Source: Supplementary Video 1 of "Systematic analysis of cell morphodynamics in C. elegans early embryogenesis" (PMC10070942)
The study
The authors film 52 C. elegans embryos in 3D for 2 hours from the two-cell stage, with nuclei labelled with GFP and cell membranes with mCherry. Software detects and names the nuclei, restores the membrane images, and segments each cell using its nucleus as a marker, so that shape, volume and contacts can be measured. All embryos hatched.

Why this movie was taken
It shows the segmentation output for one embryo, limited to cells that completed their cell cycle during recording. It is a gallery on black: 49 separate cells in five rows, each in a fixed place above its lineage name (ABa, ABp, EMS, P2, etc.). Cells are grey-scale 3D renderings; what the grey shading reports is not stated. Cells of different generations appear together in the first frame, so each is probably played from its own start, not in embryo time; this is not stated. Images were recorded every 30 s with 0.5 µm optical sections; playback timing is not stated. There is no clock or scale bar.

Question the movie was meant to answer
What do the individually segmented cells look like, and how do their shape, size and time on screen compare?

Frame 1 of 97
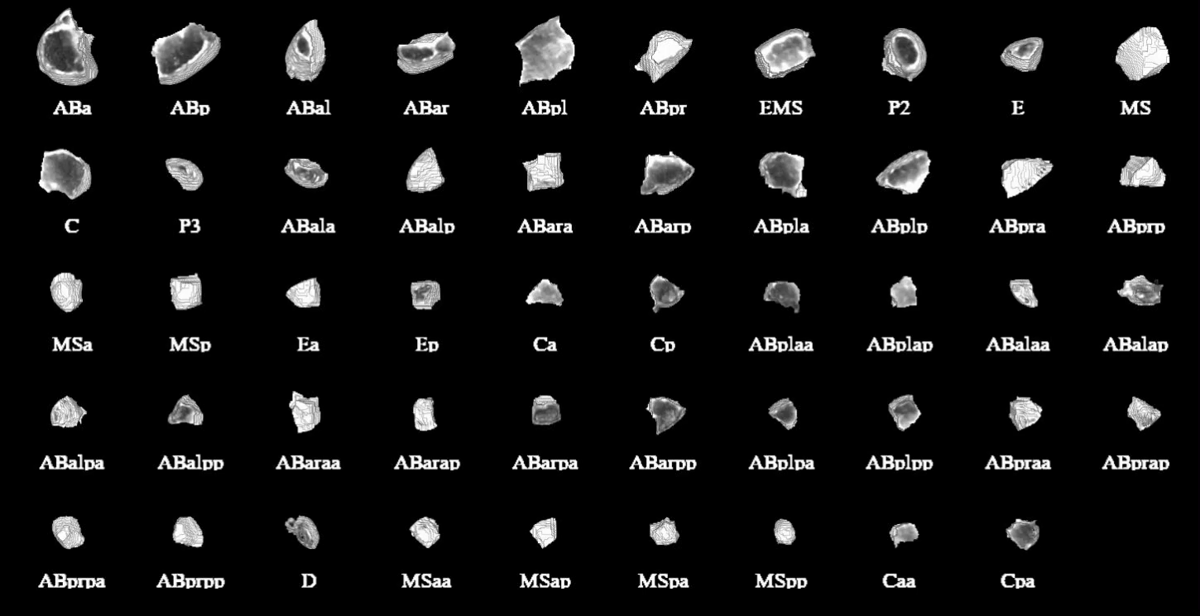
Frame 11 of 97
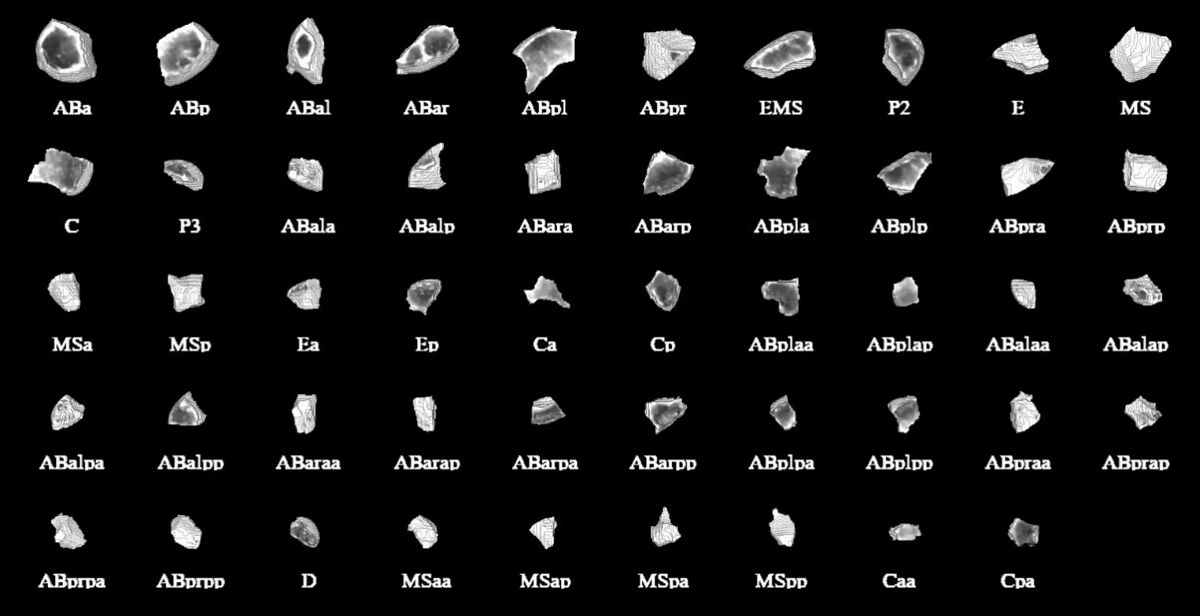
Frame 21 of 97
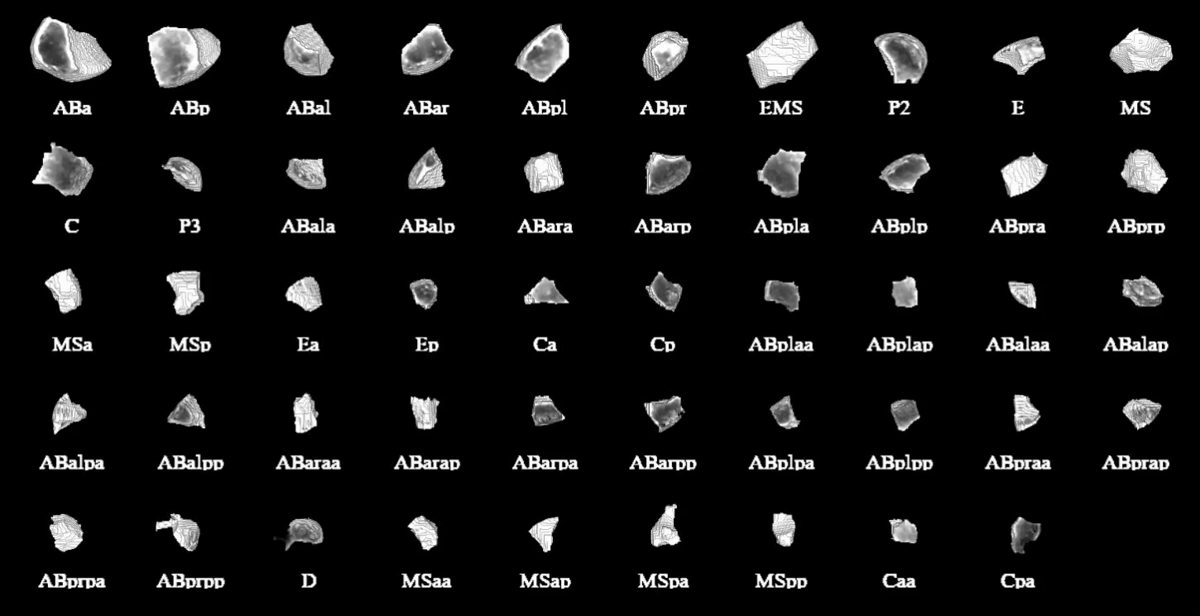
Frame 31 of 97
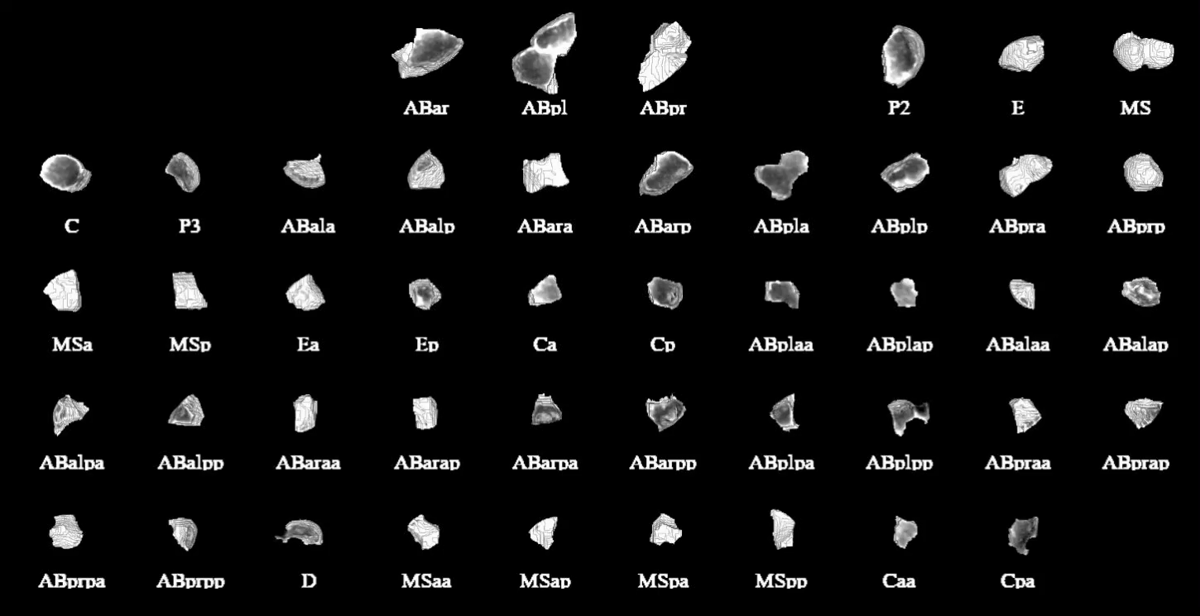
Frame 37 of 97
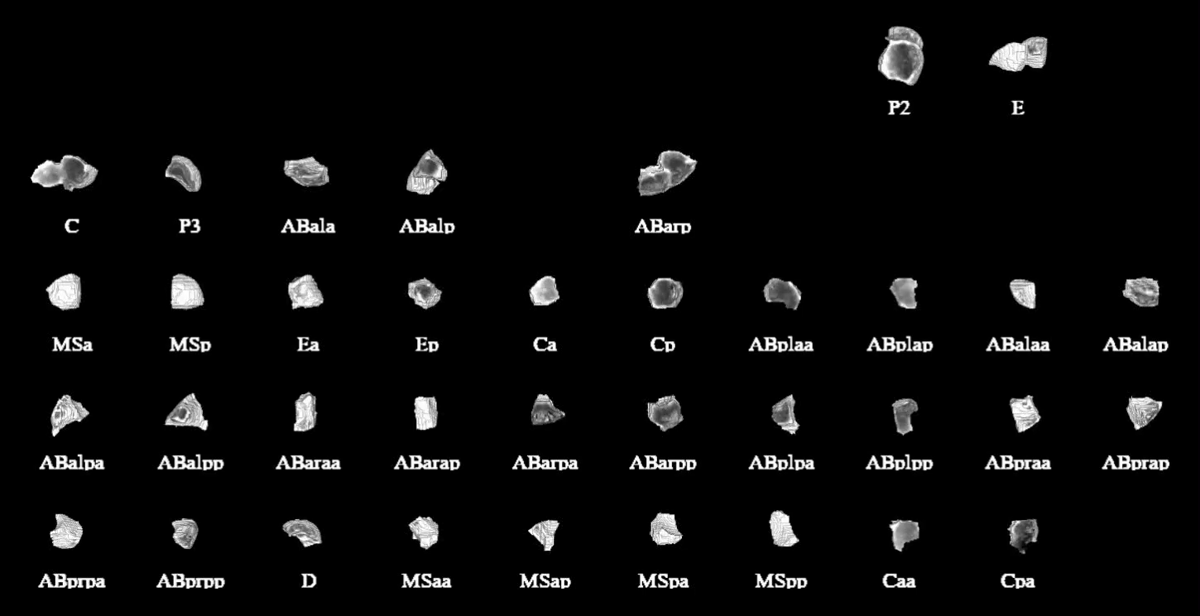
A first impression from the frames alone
An extension or hook recurs for three generations along the left ABpl branch. ABpl draws out a corner process (frames 3-11) and is compact by about frame 20. ABpla carries an arm from about frame 9, largely lost by frames 24-27. ABplaa is L-shaped or hooked from about frame 5 to 18, then fills in. The right-side counterparts show nothing comparable lasting so long. ABpl's irregularity is known from other work. A repeat in the anterior daughter at each generation, early in each clip, is not explained by the notes. My inference is that either this branch is repeatedly protrusive, or its position on the left moulds each new cell around the same neighbours. ABplaa's right-angled notch at frames 5-7 warns that some of this may be mask error.

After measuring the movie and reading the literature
Left ABpl branch: known arm, then unexplained indentations
In one worm embryo, the left-side cell ABpl and its front daughter and granddaughter have more indented average outlines than the other AB cells of their generations; the first is a known cell extension, and the later two point other ways and have an untested cause, so a single repeating behaviour is not shown.

The decisive tests could not be run: these files hold no raw membranes for the three cells and no second embryo showing them. What follows is outline geometry in one embryo, from one view.

Seen. By mean solidity over the first 80% of life, ABpl is the least convex of 4 AB cells, ABpla of 8 and ABplaa of 16: 3 of 3 generations (0.897, 0.882, 0.887, against 0.946, 0.951, 0.917 for ABpr, ABpra, ABpraa). This holds in 6 of 6 threshold and smoothing settings.

Seen, against one recurring behaviour. In the first quarter of life the branch is lowest in only 2 of 3 generations, from 50 to 80% in 1 of 3, and by single-frame minimum in 1 of 3. Its main process points lower left in ABpl, upper right in ABpla and mostly lower right in ABplaa; ABpla's arm comes mid-clip. Across 47 cells the three rank 9th, 3rd and 5th; Ca and Cpa are more concave, and ABplpp nearly ties ABplaa. ABpra has a taper of its own, and ABplaa's masks flicker with square notches.

Known. ABpl's irregularity, its contrast with ABpr and its smoothing before division are published; a protrusion filter ranks ABpl and MS highest; its ventral lamellipodium intercalates into the EMS furrow. That the process seen here is this lamellipodium is inferred from timing, taking one frame as 30 s.

Untested. For ABpla and ABplaa I prefer moulding by neighbours plus some mask error. The support is analogy: in Video 3, another embryo, 2 of 2 marked cells become concave against a rounded dividing neighbour with visible membrane. The lower recovers promptly; the upper stays indented long after, which does not fit so neatly. Loss of the extensions in ABpl and ABpla fits the paper's mitotic rounding; ABplaa first fills in too early for that, dips, then rounds. Error is likely in part of ABplaa's hook, since 10 of 23 checked variable contacts in the paper were false detections. The left cells are probably seen flat-on, which may exaggerate the left-right contrast (inference).

The source paper measures solidity, but the text I read or searched does not discuss ABpl's shape. Nearest paper opened: PMC7721714. All that is left as new is low mean convexity of two ABpl descendants in 1 embryo.

Verdict: a known ABpl extension followed by concavity of untested cause in two descendants. A three-generation protrusive trait is not supported; the deposited 52-embryo data could settle whether the descendants are reproducibly concave.

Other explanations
A. Intrinsically protrusive for three generations (about 10%). For: lowest mean AB solidity in 3 of 3 generations; ABpl has a described lamellipodium. Against: three directions, different timing, lowest in only 2 of 3 in the first quarter and 1 of 3 from 50 to 80%, P1-derived cells equally concave; PMC6776615 says blastomeres at this stage do not form bona fide protrusions for directed migration.

B. Mask error explains both daughters entirely (about 20%; about 50% for much of the ABplaa hook alone). For: ABplaa flicker and square notches; an obviously wrong spur in ABprpa f46; narrow red spurs in Video3 f216-228; 10 of 23 checked variable contacts were false positives; jagged late masks in Supplementary Fig. 3. Against: the ABpla arm is continuous over about 7-10 frames with overlap 0.87-0.94; the ABplaa mean rank survives 4 px opening.

C. Viewing geometry, a contributing factor to the left-right difference rather than an alternative total (about 30%). The ABpl branch shows smooth grey faces and the ABpr branch terraced ones, so the left cells are probably seen flat-on and right-side concavities in depth could be missed (inference). Not the whole story for ABpl, whose 3D irregularity is published.

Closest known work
Nearest: PMC7721714 (CShaper; passages opened). Same: ABpl among the two most irregular cells, humps mid-life, contrast with ABpr, smooth before division, anteroventral migration. Differs: passages read do not follow ABpla and ABplaa; its Fig. 4b lineage tree of irregularity, which I could not view, may already contain them.

PMC6776615 (passages opened). Same: ventral ABpl lamellipodium into the EMS furrow, with RNAi. Differs: ABpl only in the passages returned; searching ABpla gave none.

PMC10307944 (FlowShape; passages opened). Same: protrusion filter highest in ABpl and MS; cells spherical before division. Differs: seven-cell stage.

PMC8794267 (phase field; passages opened). Same: ABpl most deformed, anteroventral protrusions. Differs: 1-8 cell stages.

PMC12806067 (3DCSQ; passages opened). Same: ABpl deformation reproducible. Differs: no ABpla passage returned.

PMC12236823 (tension map; passages opened): nothing on ABpl shape returned. Pohl and Bao 2010 is cited by several of these; not opened.

Left as new: only the low mean convexity of ABpla and ABplaa in 1 embryo.

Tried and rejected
- One persistent process passed down the branch: rejected, direction changes each generation.
- Threshold or thin spurs as the cause of the mean rank: rejected, 6 of 6 settings agree.
- Early in each clip: rejected for ABpla, arm mid-clip; lowest in only 2 of 3 generations in the first quarter.
- Lowest throughout life: rejected, 1 of 3 generations from 50 to 80% and 1 of 3 by single-frame minimum.
- Unique in the embryo: rejected, Ca and Cpa are lower and three MS-lineage cells comparable.
- Repeat in other movies: Video2 undecodable, Video3 shows other cells.
- A crop meant for ABplaa showed the row below and was not used; a first montage script failed and was redone.

